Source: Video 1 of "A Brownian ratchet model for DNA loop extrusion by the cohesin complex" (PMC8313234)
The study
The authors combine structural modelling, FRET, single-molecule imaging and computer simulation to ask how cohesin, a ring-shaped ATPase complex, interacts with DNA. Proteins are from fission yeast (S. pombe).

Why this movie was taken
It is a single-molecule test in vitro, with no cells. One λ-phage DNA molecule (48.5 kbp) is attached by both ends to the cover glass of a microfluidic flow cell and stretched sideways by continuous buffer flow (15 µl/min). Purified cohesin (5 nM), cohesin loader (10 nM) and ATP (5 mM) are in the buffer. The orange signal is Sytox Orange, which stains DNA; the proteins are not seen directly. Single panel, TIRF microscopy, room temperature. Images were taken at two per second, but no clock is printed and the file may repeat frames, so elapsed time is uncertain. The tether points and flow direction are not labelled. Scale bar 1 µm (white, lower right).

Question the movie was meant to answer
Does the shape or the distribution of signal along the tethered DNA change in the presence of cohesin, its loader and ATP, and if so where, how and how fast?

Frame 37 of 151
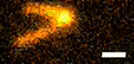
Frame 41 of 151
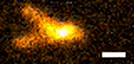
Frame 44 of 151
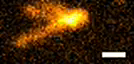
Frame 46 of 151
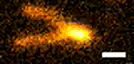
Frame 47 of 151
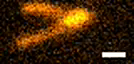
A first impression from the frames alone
DNA is transferred from both arms into a growing folded stem, then the transfer nearly stops. Seen: the last clearly separate strands (frame 35) give way to a Y whose junction moves irregularly toward the tethers. With the free end similarly extended, the arms go from more than 2 µm each to about 0.7 and 1.2 µm. The change is faster before about frame 106 and almost flat afterwards. The path counted as arms plus twice the stem stays near the starting 7 µm, so DNA is redistributed, not lost or massively condensed. Inference: this is what loop growth by cohesin, probably extrusion, looks like when flow extends the loop. Progressive bridging or loop capture would also conserve path length, and no protein or control is shown.

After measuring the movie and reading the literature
Both DNA arms feed a loop that slows
In the one DNA molecule filmed, DNA moves unevenly from both anchored arms into a growing folded loop, on average faster early than late, which is what the authors describe and plot as cohesin loop extrusion.

This report rests on one DNA molecule in one movie. The tests that would identify the cause, namely the same DNA without cohesin, loader or ATP hydrolysis, and labelled protein, cannot be run, and I found none for this assay in the parts of the paper I read.

What is seen is real. DNA held by both ends begins as an open U and ends as a Y with two short arms and a long stem. One frame in three is a repeat, leaving 101 images over about 50 s. The total DNA signal is constant to about 4% across time bins. Comparing only equally extended images, the junction moves from 3.28 to 1.53 µm, and the arms shorten from 2.36 to 0.81 µm and from 2.74 to 1.21 µm. By intensity the arms give up about 8 and 7.5 kbp after frame 18, so uptake is two-sided.

The timing needs narrowing. Overall, growth decelerates, from 0.50±0.04 to 0.25±0.08 kbp/s around frame 106, but it does not stop and is not smooth. It is fast at first (0.97±0.18), absent in frames 50-79 (-0.18±0.16), and still 0.36±0.10 kbp/s in frames 112-151. The constant path length is weak evidence because it follows tip extension (0.97).

Cohesin loop extrusion remains the best explanation, at about 80%, mostly because of what is published. Zippering of the arms by many cohesins is not excluded: the stem's far end is clearly wider than its neck in only 2 of 43 late images, so the open-loop argument is weak. Rising tension near the tethers could explain the slowing, but the DNA near the tethers did not thin, which goes against the simple form of that idea. A halt shared by both arms is possible, but the shared junction cut forces such a correlation.

The source paper already reports the main finding. It calls extrusion symmetrical, and Fig. 4A plots loop size flattening towards about 33 kbp for what appears to be this molecule; Fig. 4B gives rates for 21 molecules. Figs 6 and 7 discuss force and symmetry, and the supplements add nothing on this assay. Video 2 is a simulation. Two-sided saturating growth was also published for cohesin in frog-egg extract (PMC7316503). Nothing is left as new in the main finding.

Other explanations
1. Progressive bridging or zippering of the arms by many cohesins (about 14%). For: conserves DNA, moves a junction inward from both arms, can advance in bursts. The stem is hardly wider at its far end: at least 1.25 times wider than the neck in only 2 of 43 measured late images, though slightly wider in 34 of 43 (neck 5.5, far part 5.9 px rms). Against: a few images, such as 129, look like an open loop. The movie does not exclude it.
2. Passive ring or slip-link moved by diffusion or drag (about 5%). Against: the junction goes upstream, whereas flow should push a passive link to the tip (inference). The paper's diffusion-only simulation gives no sustained growth (Fig. 6A), but that is a model, not a control.
3. Flutter misread as junction movement (<1%): the trend survives tip matching and correction.
4. Bleaching, repeated frames or display scaling (<1%): total constant, repeats only stretch time. Clipping of the brightest stem pixels would understate loop size.
5. Stepwise rather than smooth growth: undecided. Step models are marginally preferred (loop BIC 152.6 against 156.5, break selection not fully penalised); local slopes vary more than a smooth curve suggests.

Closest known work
Nearest: PMC8313234, the source (opened): same experiment, two-sided growth and flattening already stated and plotted. Left as new: nothing in the main finding; only intensity bookkeeping per arm and the note on uneven growth.
PMC7316503 (Golfier 2020; passages opened): cohesin in frog-egg extract; both arms lose DNA, loop follows a saturating exponential, rate analysed against tension. Differs: extract, other cohesin.
PMC10132971 (Smc5/6; passages opened): two-sided in 89% of 102 events, about 1 kb/s, force-sensitive, with no-ATP and ATPase-mutant conditions. Differs: other SMC complex.
PMC9170158 (human NIPBL mutants; opened): similar assay, loop frequencies and rates.
PMC10132984 (CTCF; passages opened): larger loops mean higher tension in unextruded DNA.
Davidson 2019 and Kim 2019, cited by the source, did not appear in the searches and were not opened.

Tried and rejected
- Tip flutter as the cause: rejected, trend survives matching and correction.
- Full stop after frame 106: not supported, 0.25±0.08 kbp/s remains, 0.36±0.10 in frames 112-151.
- Simple 'fast before 106, flat after': contradicted locally by the halt at 50-79 and late regrowth.
- Constant path as independent proof: weakened.
- Open distal loop as strong evidence against zippering, which I first argued: withdrawn, clear in only 2 of 43 images.
- Arms visibly more stretched as cause of slowing: an early ratio suggested it but was biased by the junction offset; the fixed-window test went against it.
- Discrete steps: undecided.
- One-sided uptake: rejected for this molecule.

